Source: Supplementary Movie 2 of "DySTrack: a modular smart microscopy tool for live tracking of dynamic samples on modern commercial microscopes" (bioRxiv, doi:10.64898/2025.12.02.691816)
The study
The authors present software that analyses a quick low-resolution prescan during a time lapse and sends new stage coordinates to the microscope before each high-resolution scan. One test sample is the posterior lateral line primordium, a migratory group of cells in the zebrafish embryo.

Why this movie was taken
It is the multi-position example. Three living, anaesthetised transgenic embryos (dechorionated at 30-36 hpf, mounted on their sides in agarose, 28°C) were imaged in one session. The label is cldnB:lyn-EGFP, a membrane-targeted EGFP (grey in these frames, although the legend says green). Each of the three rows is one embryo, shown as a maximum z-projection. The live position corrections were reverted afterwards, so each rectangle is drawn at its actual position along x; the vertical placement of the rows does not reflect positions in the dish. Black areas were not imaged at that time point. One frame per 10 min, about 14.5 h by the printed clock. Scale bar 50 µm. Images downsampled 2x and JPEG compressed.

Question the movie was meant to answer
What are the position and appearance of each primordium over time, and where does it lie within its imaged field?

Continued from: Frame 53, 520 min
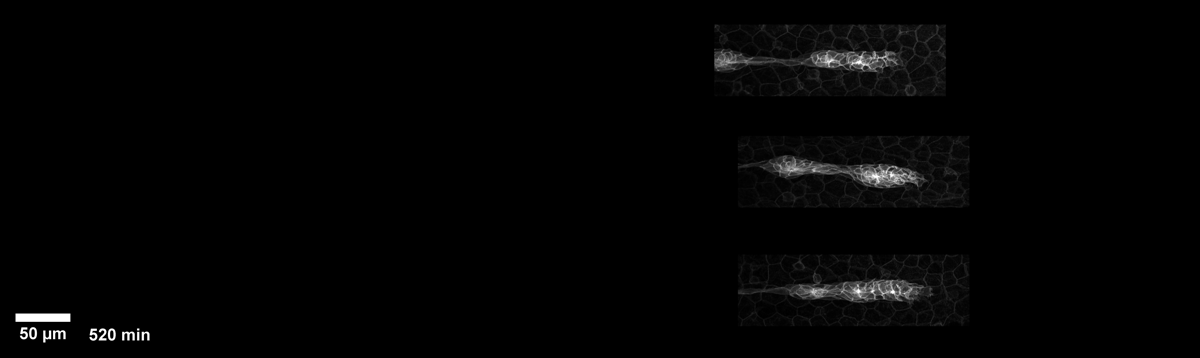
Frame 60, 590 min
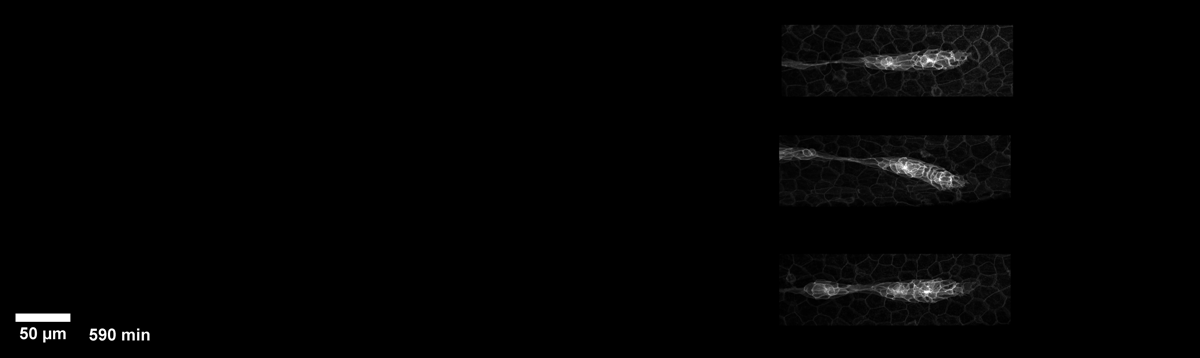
The top primordium's front stalls and then recovers, while all three groups leave a rosette trailing. Against its own skin the top tip gains only about 4 µm between 520 and 550 min, as leading cells round up and bulge to one side; the cells behind keep creeping forward, so the front is compressed. It sends out a sideways point by 570, moves again at about 0.9 µm/min, and by 590 min is narrow and aligned, probably re-steered by the Cxcl12a path. In other work, slowing the leading cells likewise compresses the group [PMC12190344]. Some rounded cells may be mitotic, though the bulge outlasts a typical division. Meanwhile the gap between the body's two foci grows from about 29 to 37 µm, mostly by 540 min.

The middle rear rosette is deposited: it stays put on its skin from 530 min while its gap reaches about 106 µm by 570. A rounded cell in the trailing chain at 580-590 min may be entering mitosis. The front swings well off its earlier line, but the skin does not rotate, which favours turning by the group over embryo bending.

In the bottom embryo towing fails again: the gap grows from about 41 to 67 µm after 540 min and a thin waist forms. The middle and bottom tips still advance about 0.85-0.95 µm/min against skin. All three keep about 40 µm of field ahead.

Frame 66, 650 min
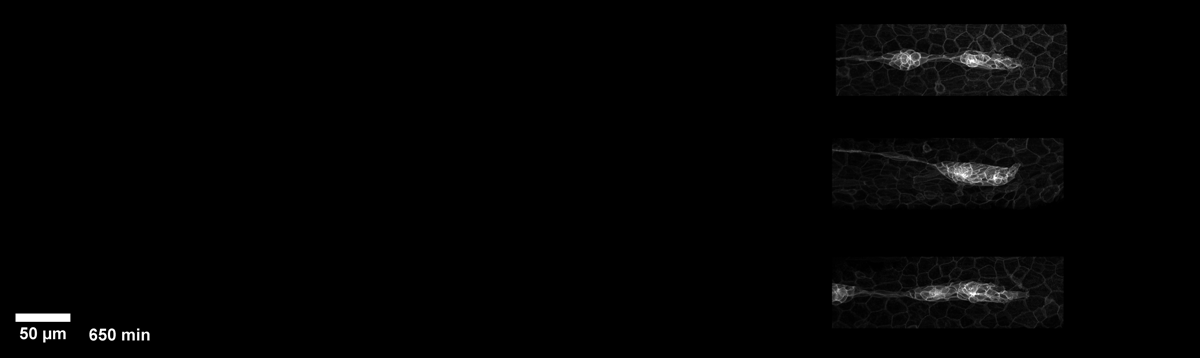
The top primordium is now depositing a rosette and the bottom one is finishing, while the middle group turns back onto a straight course. In the top embryo, the gap between the two foci grows steadily from about 36 to 56 µm. Against skin with almost no net drift, the rear rosette moves about 17 µm, mostly before 630 min, and then nearly stops. Its cells gather into a compact, rounded proneuromast behind a narrow bridge. The leading part, now small, still covers about 45 µm, leaving fewer cells for later rosettes.

The middle body swings from oblique to nearly parallel with the trunk, and its tip hooks the other way by 650 min. The surrounding skin does not visibly rotate, which favours active steering over embryo bending. Its deposited lobe leaves view, trailing a very thin chain.

In the bottom embryo the rear gap reaches about 87 µm as the strand thins. The next two foci separate and a slender extension forms in front, possibly lengthening before another deposition. About 30-40 µm of field remains ahead in all three.

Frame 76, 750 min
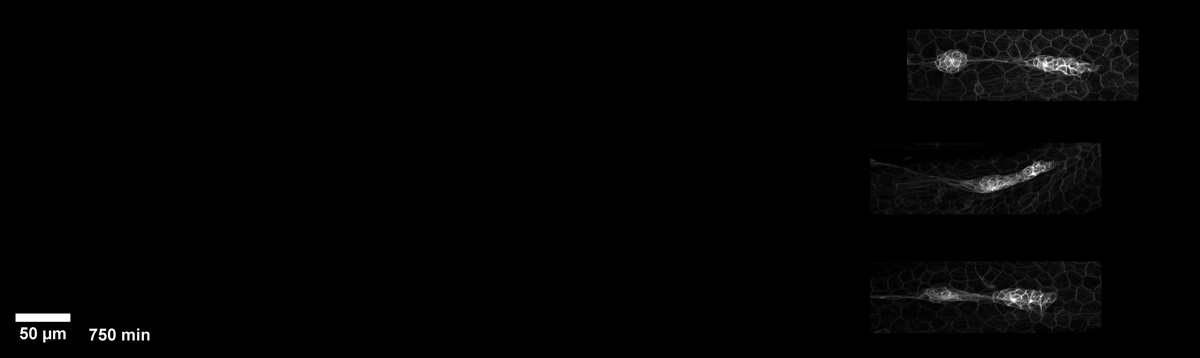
The top primordium's deposited rosette has settled into a proneuromast: it becomes a rounded cluster of radially arranged cells and moves only about 5 µm relative to its skin. The body's gap from it grows from about 59 to 86 µm, leaving a very thin chain, in which a cell rounds up at 690 min. Much of the apparent advance is shared by the skin and belongs to the drawn field position; the body itself has slowed to roughly 0.3 µm/min, perhaps through cell loss or weaker guidance. Two adjacent round cells at 670 min may be daughters; others later suggest continuing division.

The bottom group starts another deposition, its rear gap widening from about 33 to 59 µm as a waist forms, while its tip holds about 0.6 µm/min against skin.

The middle body narrows, and its two foci separate from about 30 to 38-40 µm, perhaps beginning to split. It keeps turning through the trunk's line and now points obliquely the other way. The surrounding skin does not rotate, so embryo bending is not the cause; the group is probably following a curved path. Skin cells ahead are smaller and fan out obliquely, so it may be nearing the tail tip. Its tip slows to about 0.3 µm/min after 720 min. About 40 µm of field remains ahead in all three.

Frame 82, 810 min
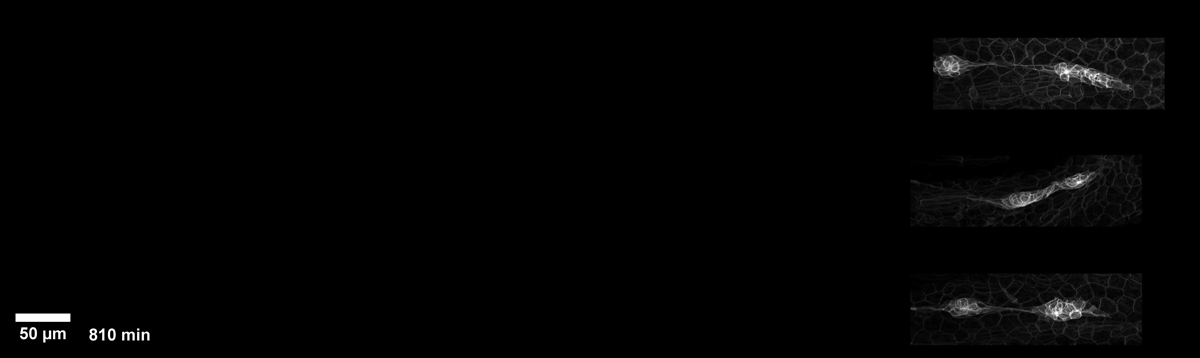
The middle primordium is now resolving into two rosettes while it slows. The distance between its foci grows from about 40 to 52-55 µm, and by 790-810 min the cells between them thin into a clear waist. Against skin the rear lobe moves only about 9 µm in the hour, so it has nearly settled, while the front lobe and tip go on about 20 µm. With so few cells left, each resulting group will be small.

In the bottom embryo, the gap to the rear rosette widens from about 60 to 84 µm as the bridge becomes a strand. That rosette keeps its place beside a branched skin-level structure and even slips back slightly on its skin, so it has settled. The body advances about 0.3-0.4 µm/min; its blunt front sends out a long, slender extension from 780 min, probably renewed protrusion. A round cell in the body at 800-810 min may be mitotic.

The top proneuromast stays put while the body lengthens, tapers and angles away, its tip advancing about 0.6 µm/min. Roughly 30-40 µm of field remains ahead in all three.

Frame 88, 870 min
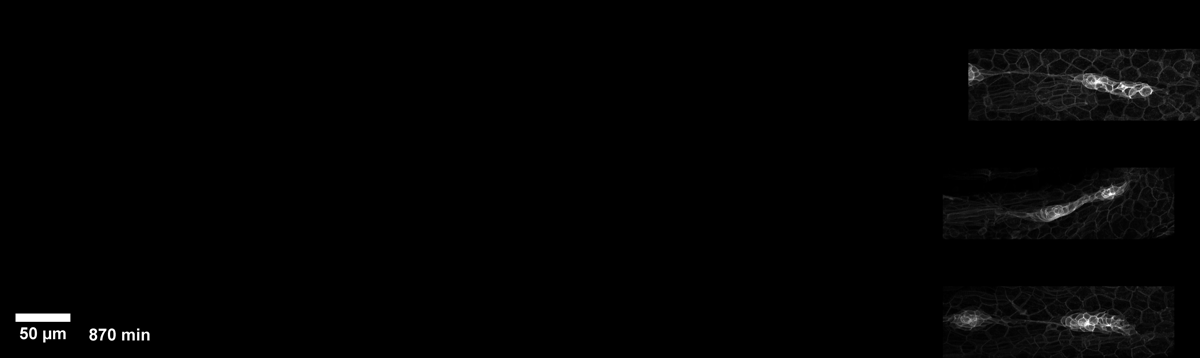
Migration is winding down unevenly as the recording ends, with the three primordia now small. The middle group has almost stopped: against its own skin its two foci and tip move only about 6-7 µm in the hour, roughly 0.1 µm/min. Its foci stay about 50-53 µm apart, joined by a continuous bridge. In other work a primordium that reaches the tail tip fragments into two or three closely placed terminal neuromasts [PMC1847803], so these lobes are probably terminal neuromasts forming at the end of the path; loss of traction for another reason cannot be excluded.

The bottom group still migrates at about 0.3-0.4 µm/min against skin. Its gap from the settled proneuromast reaches about 106 µm, and the body spreads from a compact cluster into a longer row as the slender front extension shortens, probably because cells move into the leading region. A small round cell in its trailing chain at 830 min is followed by two at 840, probably daughters.

The top body gains only about 10 µm on its skin. Its tapered front becomes blunt by 870 min, with conspicuously rounded cells; some may be mitotic, but shared rounding could also mean weakened protrusion.

About 30-40 µm of field still lies ahead of each group, so tracking outlasted the slowdown.

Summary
Each primordium is a cohesive, self-guiding group: leading cells crawl while trailing cells form epithelial rosettes that drop out as proneuromasts. In other work, Cxcl12 guides this migration and Wnt and FGF organise front and rear. This movie shows the resulting behaviour, not those signals.

Measured against each embryo's own skin, the top, middle and bottom tips averaged about 1.4, 1.6 and 1.3 µm/min to 350 min, 0.9-1.1 to 520, 0.6-0.9 to 650 and 0.35-0.45 afterwards, so slowing was gradual. Deposition came in bouts. A rear rosette lagged, a waist formed, and connecting cells stretched into a thin chain while the body moved on. The middle group shed rosettes at about 70-150, 270-310 and 460-550 min, the bottom group at about 370-430, 540-650 and 680-810 min, and the top group at about 430-510 and 590-660 min. The top and bottom groups' first lagging lobes (from about 110 and 70 min) left view while still being dragged. Bodies sometimes lengthened between bouts as new apical foci resolved, and scattered rounding suggested division.

By 870 min the groups were small: the middle had nearly stopped and the others crept.

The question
Position along x is only partly answered, because the drawn positions appear to be assigned to the wrong embryos. The middle and bottom fields coincide in every frame. The top embryo's skin fits the steps of those fields, and the bottom embryo's skin fits the steps of the top field (correlation 0.99 each). The middle embryo's own positions are apparently not shown. Each track can still be recovered from the skin: the tips advanced about 835, 885 and 860 µm (top, middle, bottom), four times the field length, with smooth progress instead of the drawn jumps.

Position within the field is answered well. The 0, 170, 350, 520 and 870 min frames show all three groups inside their fields, with the tip usually about four-fifths of the way along and roughly 40 µm ahead. The closest approach is the bottom group at 70-80 min, with about 18 µm.

Appearance is answered well for the body: long and multi-rosette at 0 min, repeatedly shedding, and small or two-lobed by 870 min. It is only partly answered for deposited rosettes, which often leave the field. True vertical position and depth cannot be read.

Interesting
1. Lagging is reversible. The bottom rear gap reached about 50 µm at 230-250 min and returned to about 40 by 290; at 470 min its next rear rosette nearly stopped, then kept pace with the body again. A rosette may commit to deposition only when its traction falls below the pull through adhesion; models in other work also make deposition depend on relative leading and trailing speed and on coupling [PMC12190344]. The first reversal is fairly certain, the mechanism a guess. Laser-cut the waist early or late, and image traction or Cadherin tension reporters.

2. The top front stalled for about 30 min from 520 min, rounded, bulged sideways and realigned by 590. This could be a temporary loss of polarity or guidance, or leading cells rounding to divide. I am confident in the stall, less in the cause. Image a Cxcr4b-Cxcr7b lifetime reporter with Cxcl12a and F-actin.

3. The middle group turned through about 40 degrees between 590 and 750 min while its skin did not rotate, then stopped as two joined lobes about 50 µm apart. In other work the primordium fragments into two or three terminal neuromasts at the tail tip [PMC1847803], so this is probably the path's end, though the tail tip itself is not identified here. Confidence is moderate. Image a wider view of the tail, image longer to see the lobes separate, and mark Cxcl12a to show where the path bends and ends.

